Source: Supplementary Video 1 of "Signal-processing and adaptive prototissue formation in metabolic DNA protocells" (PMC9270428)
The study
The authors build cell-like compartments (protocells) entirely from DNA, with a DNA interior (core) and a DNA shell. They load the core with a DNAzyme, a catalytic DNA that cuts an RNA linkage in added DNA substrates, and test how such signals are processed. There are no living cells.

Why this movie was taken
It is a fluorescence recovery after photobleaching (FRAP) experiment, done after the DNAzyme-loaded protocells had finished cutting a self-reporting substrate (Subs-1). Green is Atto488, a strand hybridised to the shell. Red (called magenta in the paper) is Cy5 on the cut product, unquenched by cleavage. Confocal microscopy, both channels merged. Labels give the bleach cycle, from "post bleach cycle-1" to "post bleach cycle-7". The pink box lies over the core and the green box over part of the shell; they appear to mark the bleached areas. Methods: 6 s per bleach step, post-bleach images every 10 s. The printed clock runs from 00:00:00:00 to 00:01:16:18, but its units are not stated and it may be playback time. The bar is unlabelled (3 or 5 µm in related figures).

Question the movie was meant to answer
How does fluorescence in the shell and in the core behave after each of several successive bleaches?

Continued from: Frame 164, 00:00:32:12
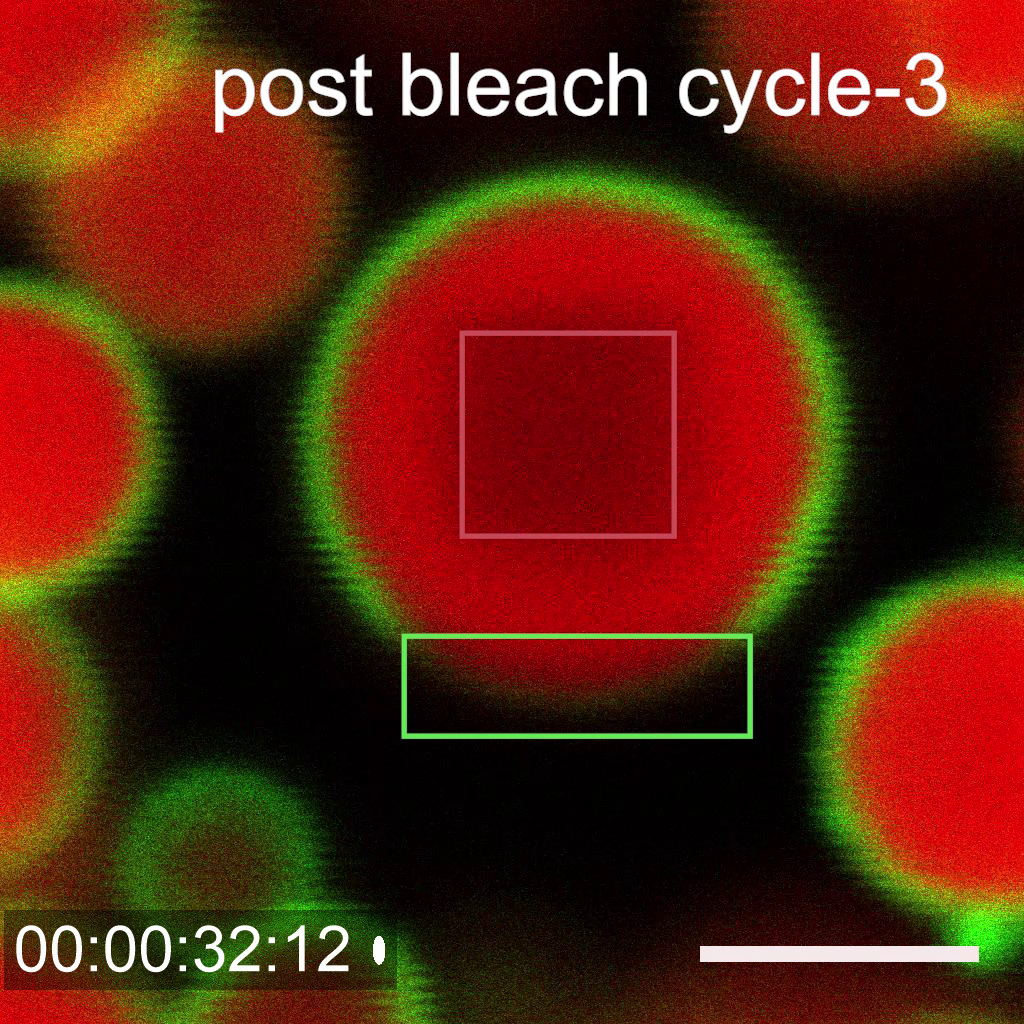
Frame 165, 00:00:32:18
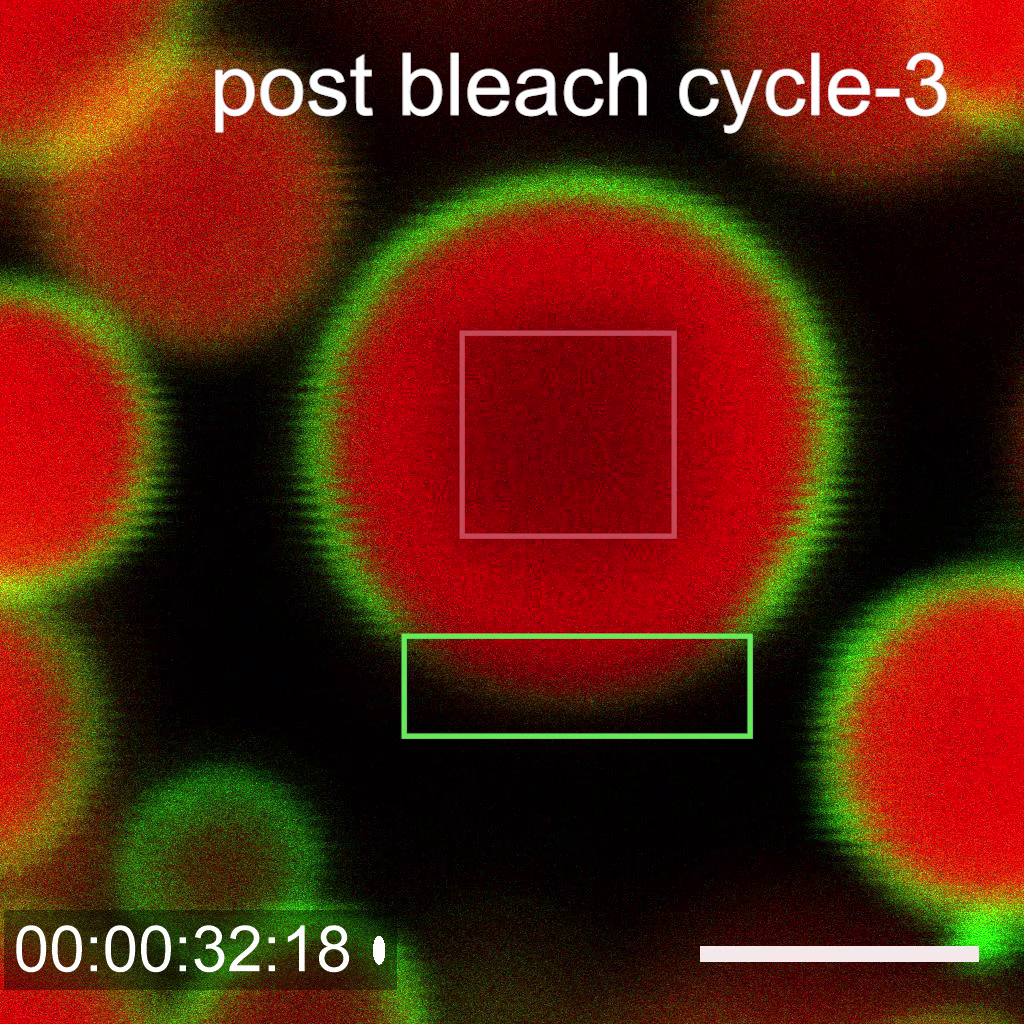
The protocell has reached its third plateau, with no change in core or shell beyond frame-to-frame noise. Cy5 product remains clearly dimmer in the boxed centre than in the outer core, and the edge of this deficit neither sharpens nor moves inward. Whatever restored most of the signal has therefore run its course, whether mobile product mixing through the core or Cy5 leaving a reversible dark state. The remaining product in the box is probably permanently bleached and held by core DNA, though this interval is too short to exclude very slow exchange.

The part of the core beside the bleached shell arc is also somewhat dimmer than the opposite side. Some Cy5 may have been bleached there too and likewise retained, although uneven focus could contribute. The arc itself gains no visible Atto488 from its bright flanks, so its hybridised strands still appear anchored.

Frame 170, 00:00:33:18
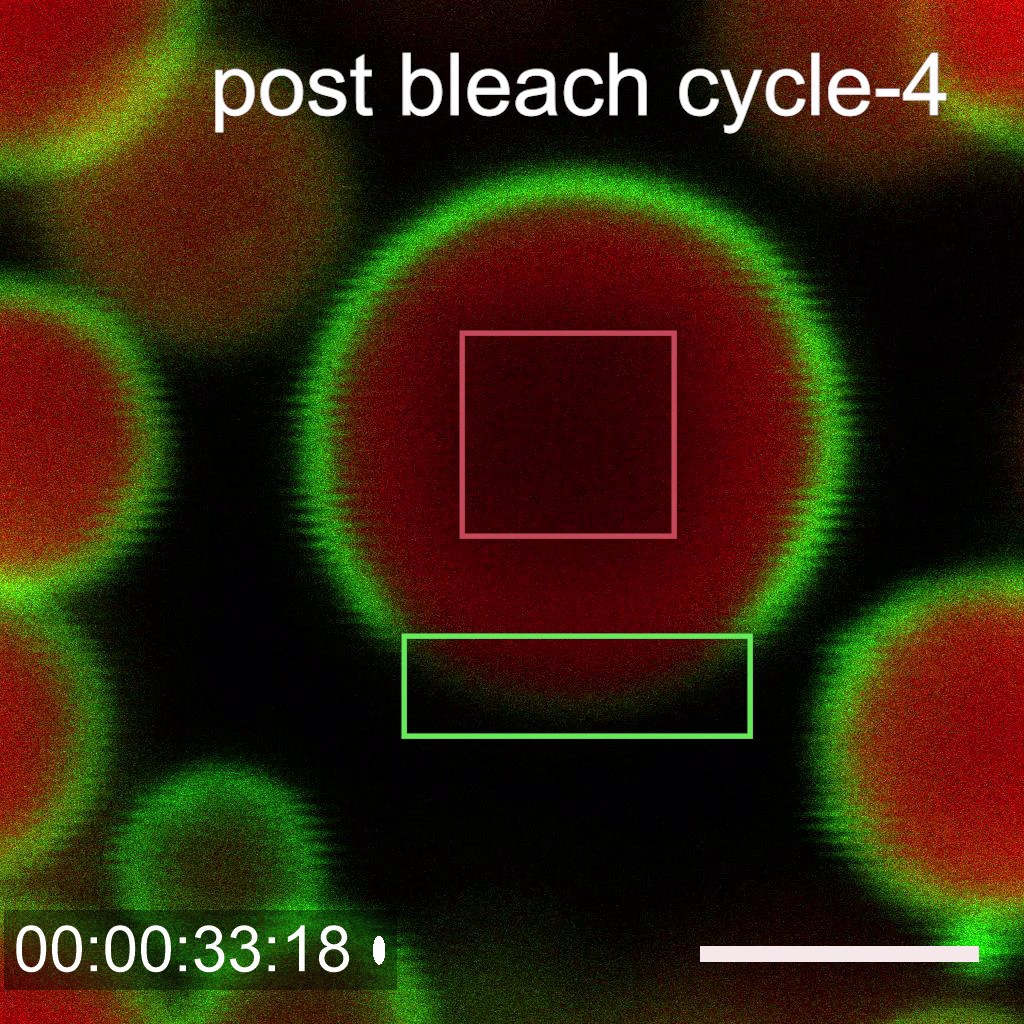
The fourth bleach again darkens Cy5 product across the whole core, and the signal is rebuilding but remains far below its earlier plateau. The boxed centre falls almost to background, and the outer core keeps about twice as much. Both then rise between two and three times, with the outer core staying ahead and no bright front closing in on the box. That proportional, simultaneous rise fits Cy5 leaving a reversible dark state in place, on top of a permanently bleached share concentrated at the centre.

Unboxed neighbours also lose Cy5 signal, though less deeply, and recover in parallel, so the cause cannot lie only within the target.

Atto488 jumps by about a tenth in the unboxed shell as Cy5 falls, a fourth repeat of the inverse relation. A small neighbour with a dimmer core brightens in about the same proportion. It loses a similar fraction of the Cy5 signal it has, and its shell is blurred over its core, so it neither supports nor contradicts energy transfer. The boxed arc stays dim, so its bleached strands are still not replaced.

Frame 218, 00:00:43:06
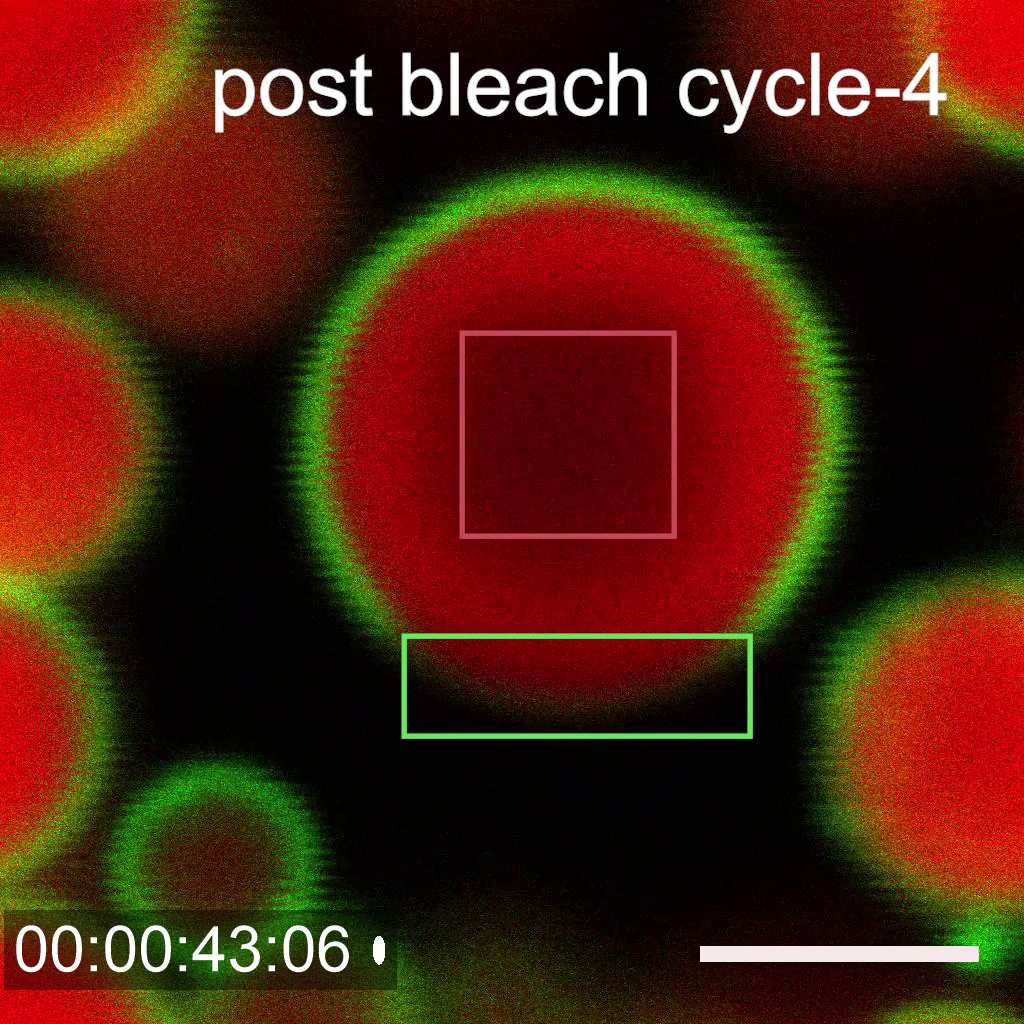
The core regains Cy5 fluorescence, mostly early in the interval, then levels off with its boxed centre at the lowest plateau so far, at little more than half the outer core's signal. The soft-edged deficit neither narrows nor fills in from its margins, so little fluorescent product seems to be entering it. Much of the product in the centre probably exchanges poorly and darkens further with each bleach. The outer core, centre and unboxed neighbours again recover on similar schedules, which fits Cy5 leaving a reversible dark state, though some mobile product could contribute.

The focal plane shifts through this interval: the small neighbour and one at the left become sharper rings, while the right-hand neighbour and others are cut nearer their caps. Signal changes on individual neighbours therefore need care. Atto488 fades again in the unboxed shell as Cy5 returns, in keeping with energy transfer. The small neighbour's ring looks brighter because it comes into focus, while its total Atto488 falls about as much as the target's. The boxed arc gains no Atto488, consistent with anchored strands.

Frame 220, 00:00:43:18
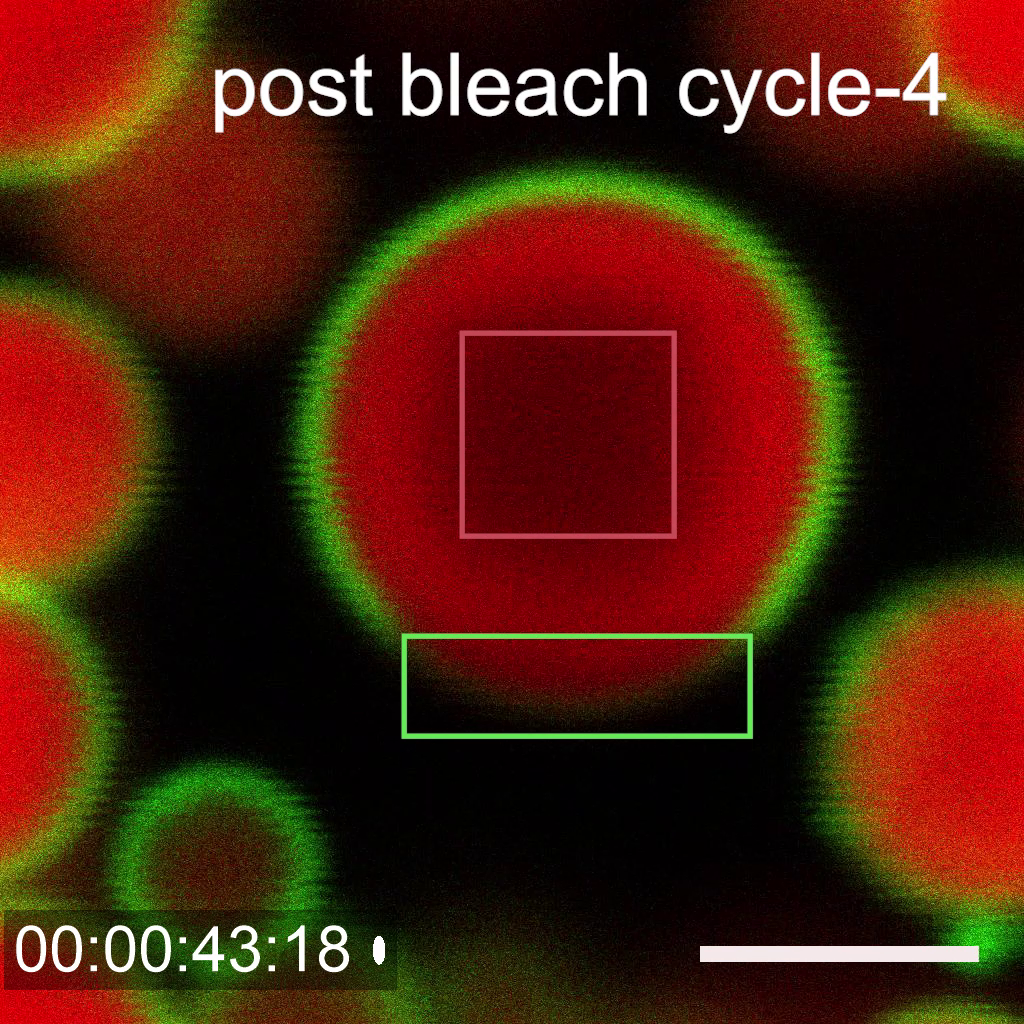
The protocell has reached its fourth plateau: neither Cy5 in the core nor Atto488 in the shell changes beyond frame-to-frame noise. The dark centre keeps its depth and soft edge, so the remaining fluorescent product is not visibly mixing into it, as expected if much of the product is held by core DNA. This interval is too short to rule out slow exchange.

The outer core, which sat near display saturation at the second plateau, now stays below it, while the larger unboxed neighbours remain brighter. Lasting Cy5 loss therefore reaches beyond the box in the target. Either bleaching light spreads through the core, or a mobile share of product carries the loss outward; this steady state cannot separate them.

The boxed shell arc still gains no Atto488 from its flanks, so its hybridised strands appear anchored. Steady Atto488 alongside steady Cy5 is compatible with energy transfer but does not test it.

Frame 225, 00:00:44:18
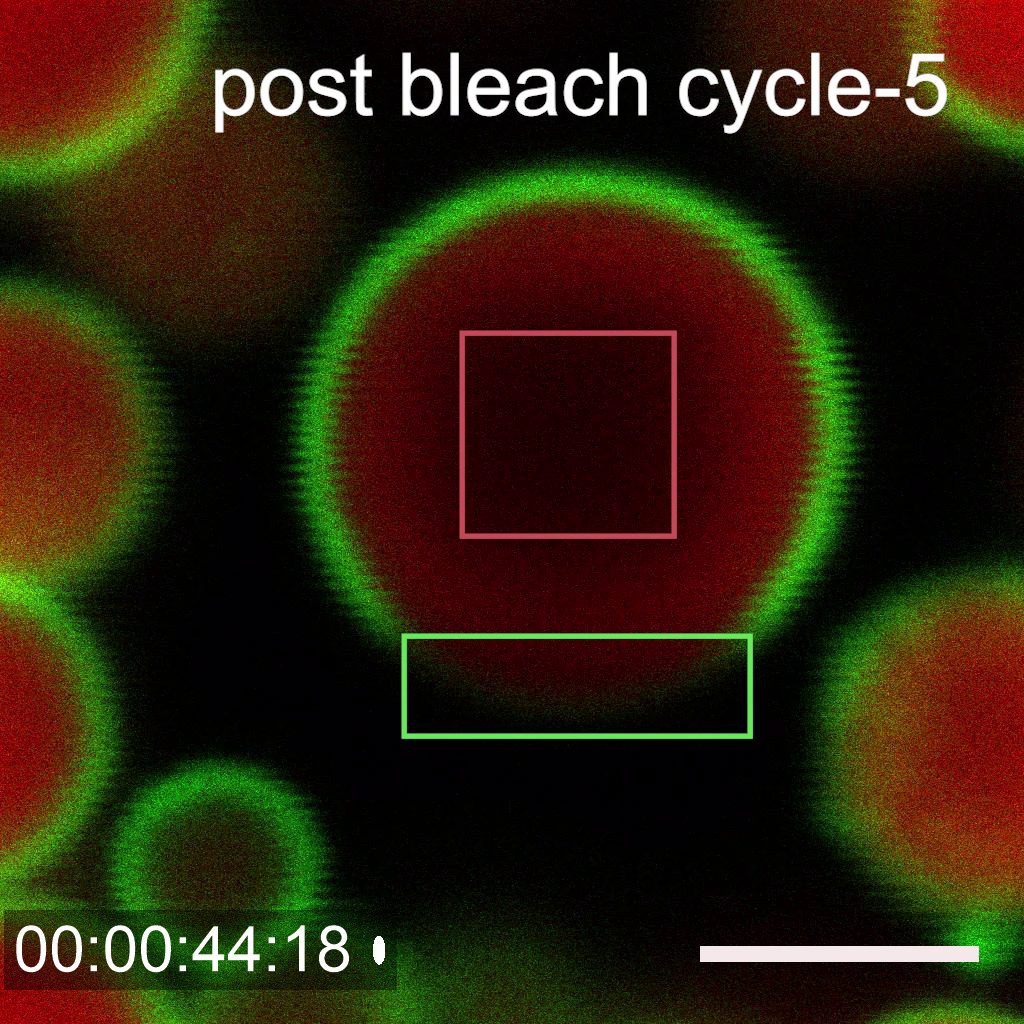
The fifth bleach drives Cy5 product in the core to near background, and the core is rebuilding steadily. The boxed centre stays by far the darkest part, but it rises by about the same factor as the outer core, roughly two and a half times. No bright front moves in from the core's margin, so the pattern still fits product regaining fluorescence in place around a permanently bleached centre.

Unboxed neighbours offer a further clue. The bleach removes about 85% of the Cy5 signal in the box, 80% in the outer core, 60 to 70% in the nearest neighbours and about 40% in one near the edge of view. The right-hand neighbour loses slightly more on the side facing the target than on its far side. Such a graded loss suggests bleaching light spreading from the target: weak exposure could push Cy5 into a reversible dark state, while the strong dose in the box destroys more of it. Neighbours are cropped or cut off-centre, so the gradient within any one of them is less certain.

Atto488 in the unboxed shell jumps again as Cy5 falls, and the small neighbour's rises somewhat less, consistent with energy transfer. The boxed arc remains dim, so its bleached strands are not being replaced.

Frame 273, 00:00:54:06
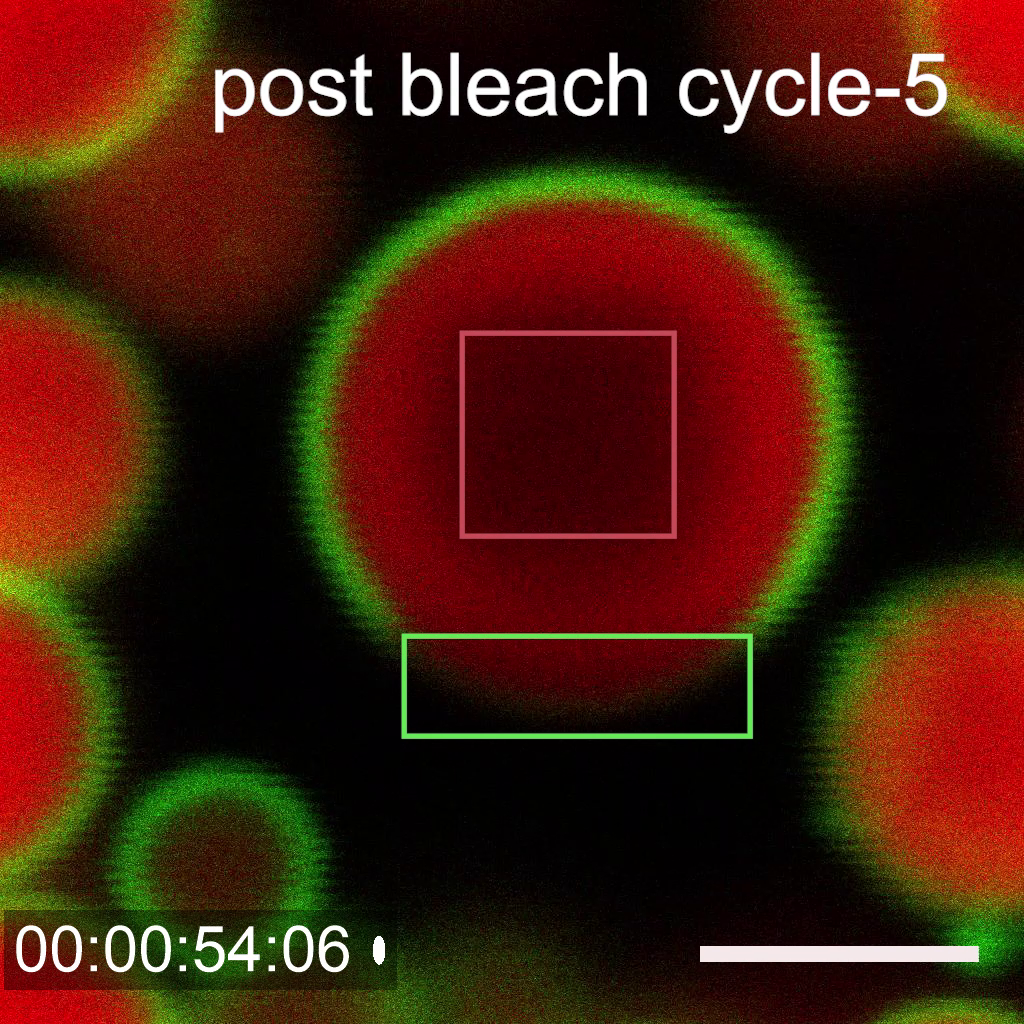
The core recovers part of its Cy5 signal, mostly early in the interval, then levels off with the boxed centre at its lowest plateau yet. The centre rises nearly in step with the outer core, but it ends at only half the outer signal and the steep difference persists. Freely moving product should have flattened that gradient, so most remaining product probably exchanges slowly, perhaps base-paired to core DNA. A reversible Cy5 dark state then explains the core-wide loss and return better than product passing through the box.

The larger neighbours return to about nine tenths of their previous plateau, the target's outer core to about four fifths and the boxed centre to about three quarters. This fits mainly reversible darkening at low light dose and increasing permanent loss nearer the box. The right-hand neighbour's target-facing side catches up only partly, but that protocell is now cut nearer its cap, so its own gradient is hard to interpret.

Atto488 in the unboxed shell fades as Cy5 returns, again compatible with energy transfer. The bleached arc does not refill, consistent with anchored strands.

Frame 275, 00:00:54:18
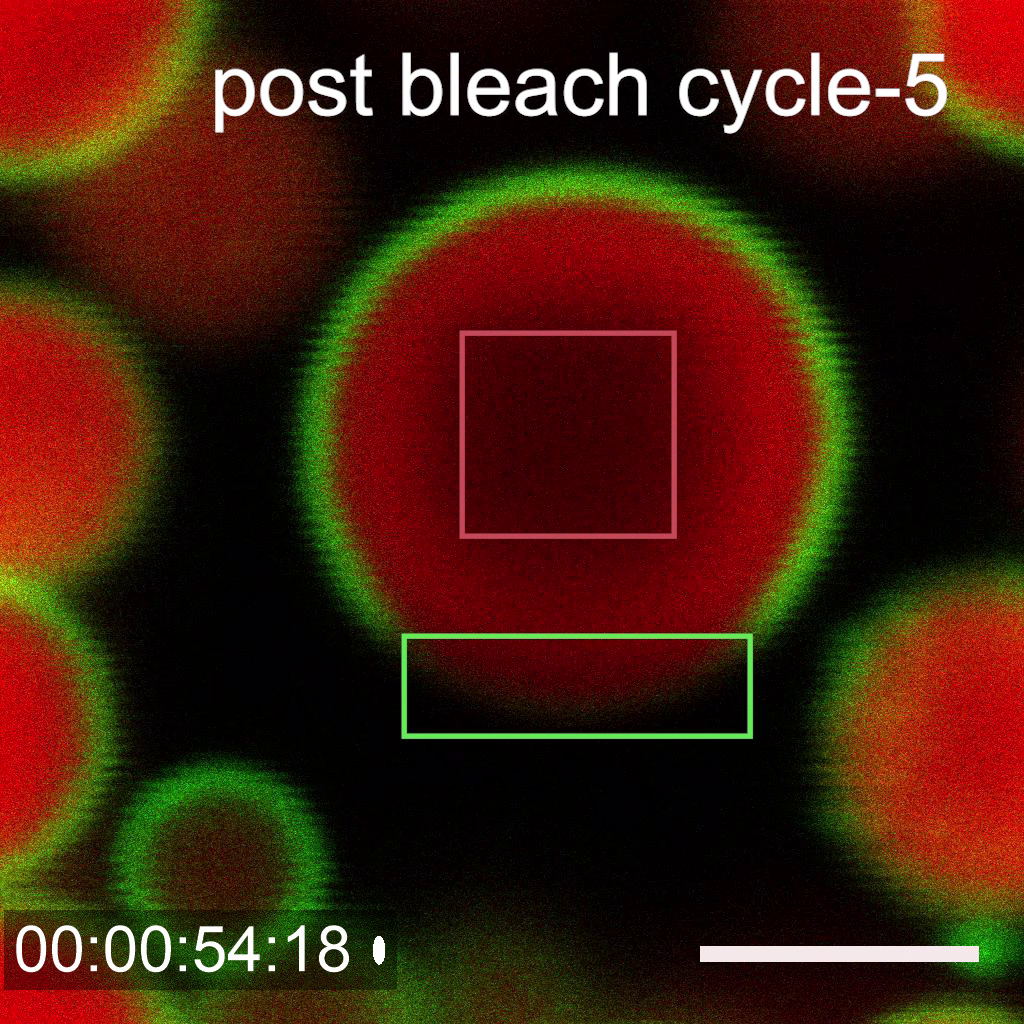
The protocell has reached its fifth plateau, and neither Cy5 in the core nor Atto488 in the shell changes beyond frame-to-frame noise. The steep step between the dark boxed centre and the brighter outer core persists. With the outer core well below display saturation, a gradual levelling of the two would now be easier to see than at the first plateaus, and none appears. Most remaining product therefore probably stays where it is, perhaps paired to core DNA, although this interval is too short to exclude slow exchange.

Neighbouring cores also hold steady, so whatever restored their Cy5, most likely escape from a reversible dark state, has largely finished there too.

The boxed shell arc gains no Atto488 from its bright flanks, consistent with anchored strands. Steady Atto488 alongside steady Cy5 is compatible with energy transfer but does not test it.

